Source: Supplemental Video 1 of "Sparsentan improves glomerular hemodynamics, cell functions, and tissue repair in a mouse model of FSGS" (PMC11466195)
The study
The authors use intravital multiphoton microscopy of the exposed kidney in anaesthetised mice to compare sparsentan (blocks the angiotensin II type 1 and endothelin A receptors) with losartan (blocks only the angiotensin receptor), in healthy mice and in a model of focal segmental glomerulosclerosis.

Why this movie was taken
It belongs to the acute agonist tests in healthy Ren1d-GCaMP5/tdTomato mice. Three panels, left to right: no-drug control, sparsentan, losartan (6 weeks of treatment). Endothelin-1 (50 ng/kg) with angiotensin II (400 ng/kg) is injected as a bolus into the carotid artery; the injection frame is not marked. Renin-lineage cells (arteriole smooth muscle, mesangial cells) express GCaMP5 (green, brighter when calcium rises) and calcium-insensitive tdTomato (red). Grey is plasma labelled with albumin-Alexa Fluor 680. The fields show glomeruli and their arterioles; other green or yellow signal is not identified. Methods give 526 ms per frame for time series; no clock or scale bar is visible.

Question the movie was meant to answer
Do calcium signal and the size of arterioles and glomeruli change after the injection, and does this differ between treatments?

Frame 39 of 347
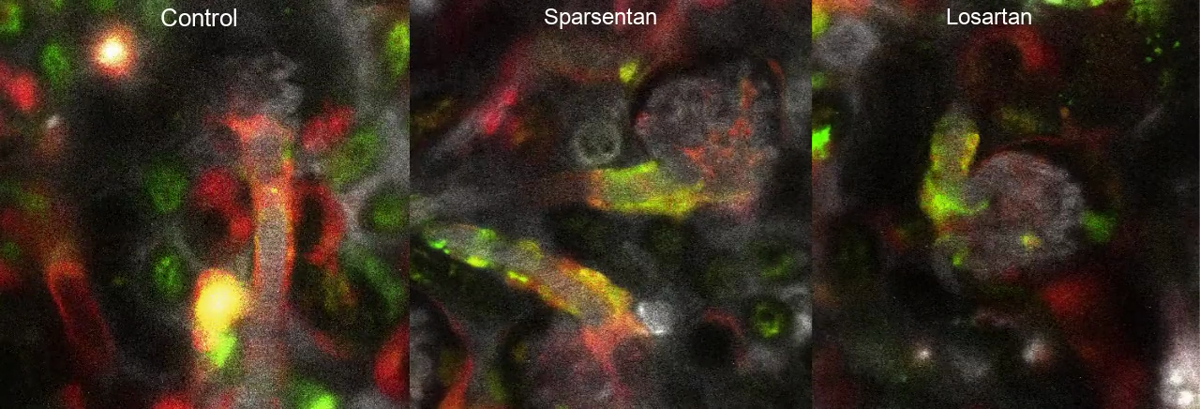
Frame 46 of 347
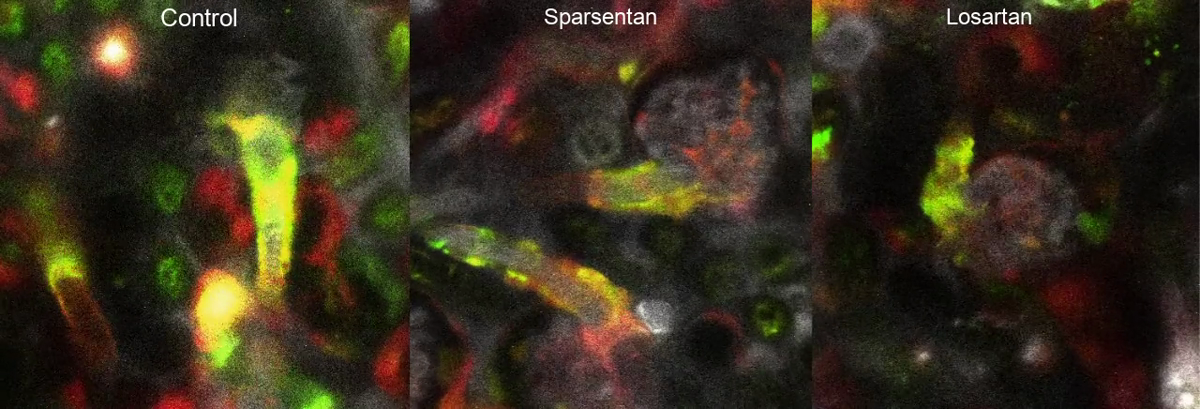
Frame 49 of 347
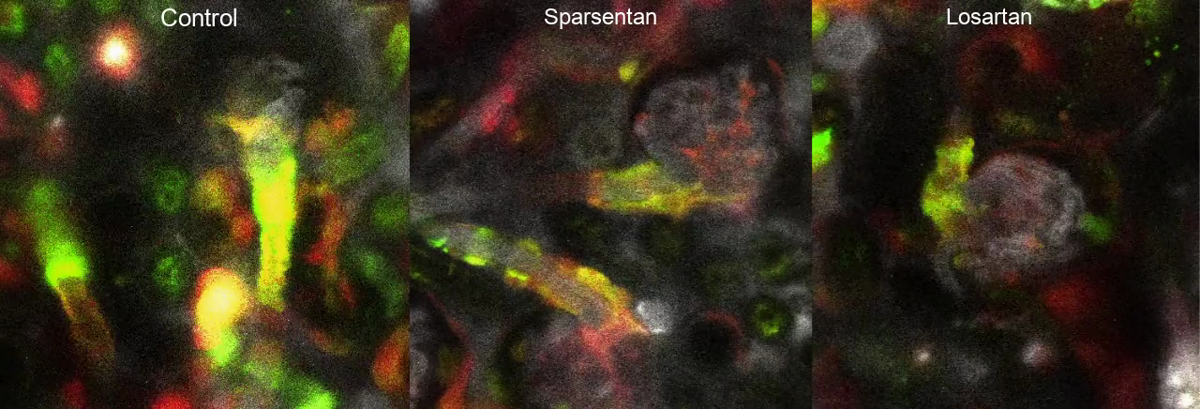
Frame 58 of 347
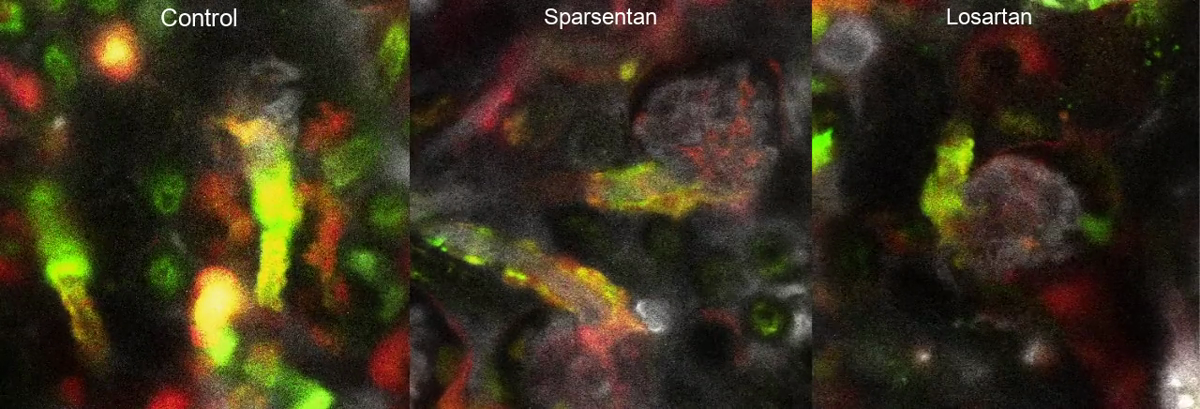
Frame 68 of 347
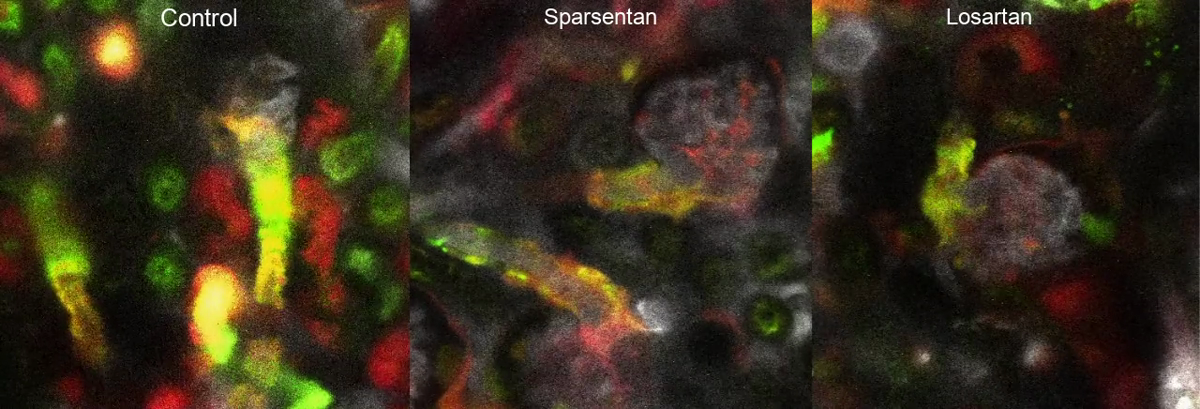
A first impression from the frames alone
Clear arteriolar calcium rise without visible closure under dual receptor block. Seen: GCaMP5 rises strongly relative to tdTomato in both vessels, yet both keep broad plasma columns, whereas control and losartan vessels narrow. Established: calcium normally activates myosin light-chain kinase, and Rho-kinase sensitises the filaments. Inference: block may suppress sensitisation or sustained entry more than initial calcium release, or residual signalling (incomplete block, ETB, stretch) raises calcium below the force threshold. Reporter saturation could make unequal calcium rises look alike.

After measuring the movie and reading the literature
Arteriole calcium rises but vessel stays mostly open
In the one filmed mouse given sparsentan, the muscle of two kidney arterioles still shows a clear, brief calcium rise after endothelin plus angiotensin while the vessels narrow only slightly, and the paper's own figure already plots a small leftover calcium rise with slight narrowing.

The tests that would settle the mechanism are missing: calibrated calcium, calcium and diameter paired across mice, and Rho-kinase or ETB inhibitors. None can be run from this movie, which has one mouse per treatment.

The claim is that, after endothelin-1 plus angiotensin II, arterioles in a sparsentan-treated mouse show a strong calcium rise yet do not close. The calcium rise is real in 2 of 2 arterioles. The green-to-red ratio climbs from about 0.15 to 0.7-1.0 from frames 20-21, red changes by about 10%, and that panel has no repeated frames and almost no saturation. The mesangium-like region shows only a small transient.

'No closure' also holds, but 'no narrowing' does not. Wall-to-wall distance falls to 0.84-0.90 of baseline in the lower vessel and 0.77 in the upper, against 0.27 in control and 0.48 in losartan. The upper vessel narrows slowly, and by the end it is no wider, relative to baseline, than control. Drift and fading of a neighbouring ring suggest that focus may contribute.

I then matched vessels for calcium gain. With green gain above 0.4 of baseline red, outer width is 0.92-1.05 in 9 of 9 sparsentan sub-segments, 0.43-0.85 in 6 of 6 control and 0.79 in 2 of 2 losartan. One sparsentan sub-segment gives 0.43 by the wall-to-wall measure, against the trend, probably a mis-picked peak. Sub-segments of one vessel are not independent. The pattern is what lost calcium sensitisation would look like, and losartan, with no saturation, still differs. But colours are uncalibrated, fold values move from 1.35-2.3 to 2.7-9.1 with background treatment, and blue is lost in bright control and losartan regions.

The paper already plots the main fact. Figure 2A shows these fields, green and open; Figure 2C-D give 1.93-fold calcium and 86% diameter with sparsentan, 5.90-fold and 52% in control, n = 8. 'Almost completely abolished' reads stronger than the movie looks. The first reader's own refuting condition, sparsentan peaks far below control across mice, is met in those averages, though with an uncalibrated sensor. Figure 5 repeats the injection in diseased mice but has no arteriolar calcium.

The simplest account is a short residual response to incompletely blocked receptors; the pressor test shows partial AT1 block, although losartan is equally partial there. A Rho-kinase contribution is plausible from isolated artery but untested. Video 2 has no marked sparsentan condition; it shows narrowing to about 75% with little ratio change, so diameter and this reporter need not track.

Verdict: observation mostly right, mechanism undecided, main result already in the paper.

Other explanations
1. Loss of calcium sensitisation (Rho-kinase) under ETA block, about 15-20% as a real contributor. For: matched-gain outer width 0.92-1.05 (9 of 9) against 0.79 in unsaturated losartan (2 of 2); ET-1 sensitises an isolated gerbil artery through Rho-kinase; in Video 2 narrowing comes with little ratio change. Against: uncalibrated, one mouse per group; upper vessel ends as narrow as controls; mechanism untested.
2. Display or sensor compression makes unequal calcium rises look alike (about 50%, can coexist with the best explanation). For: B loss in control and losartan; paper's control mean is 5.9-fold but raw merged-colour fold here is 1.9-3.6. Against: at most 8% saturation in the measured control vessel, none in losartan, whose raw fold 2.7-3.2 is close to the paper's 3.27.
3. Focus or lateral movement: below 10% for the calcium rise, since R barely changes; plausible for the late narrowing of the upper vessel.
4. Residual ETB action or stretch-induced calcium: about 15%, untested.
5. Larger resting bore under chronic sparsentan (20.2 against 14.9 um, Figure 1C) leaves a lumen open for the same shortening: compatible; makes 'broad plasma column' a weak measure, though outer width relative to baseline also differs.

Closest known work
Nearest: PMC11466195 (opened, source): same experiment; residual 1.93-fold calcium with 86% diameter is plotted. Left as new: only a same-vessel comparison of calcium gain and width across panels, n = 1 mouse each.
PMC1315339 (opened): isolated gerbil spiral modiolar artery; ET-1 constriction maintained by Rho-kinase calcium sensitisation, reversed by fasudil. Same idea that diameter can separate from calcium; differs in organ, ex vivo, no receptor blocker. Its references list Scherer 2001 on differential desensitisation of calcium mobilisation and vasoconstriction by ETA receptors (title only, not opened).
PMC11139641 (opened, passages): sparsentan review; no dissociation in the passages seen.
PMC6318859 (opened, passages): afferent arteriole responses to endothelin receptors; no arteriolar calcium in the passages returned.
PMC3714451 (opened, reference list only): not informative.
PMC1751231: not in the open collection.

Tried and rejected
Plasma-column width from blue as main diameter measure: rejected, B is lost or noisy in bright regions of control and losartan. Wall peaks of raw R: noisy. Wall-to-wall distance alone: fails where walls fuse or the peak jumps (one sparsentan sub-segment at 0.43, upper control ones near 0.2), so outer width carries the count. Absolute fold from merged colours: changes two- to fourfold or more with background treatment. Matching on absolute ratio: weakened because lower position 1 starts at 0.46, so gain and fold were matched instead. Video 2 as a repeat: no sparsentan condition marked. Duplicate or spliced frames as cause: none flagged in the sparsentan panel. First frame check ran out of memory and was redone in a check.

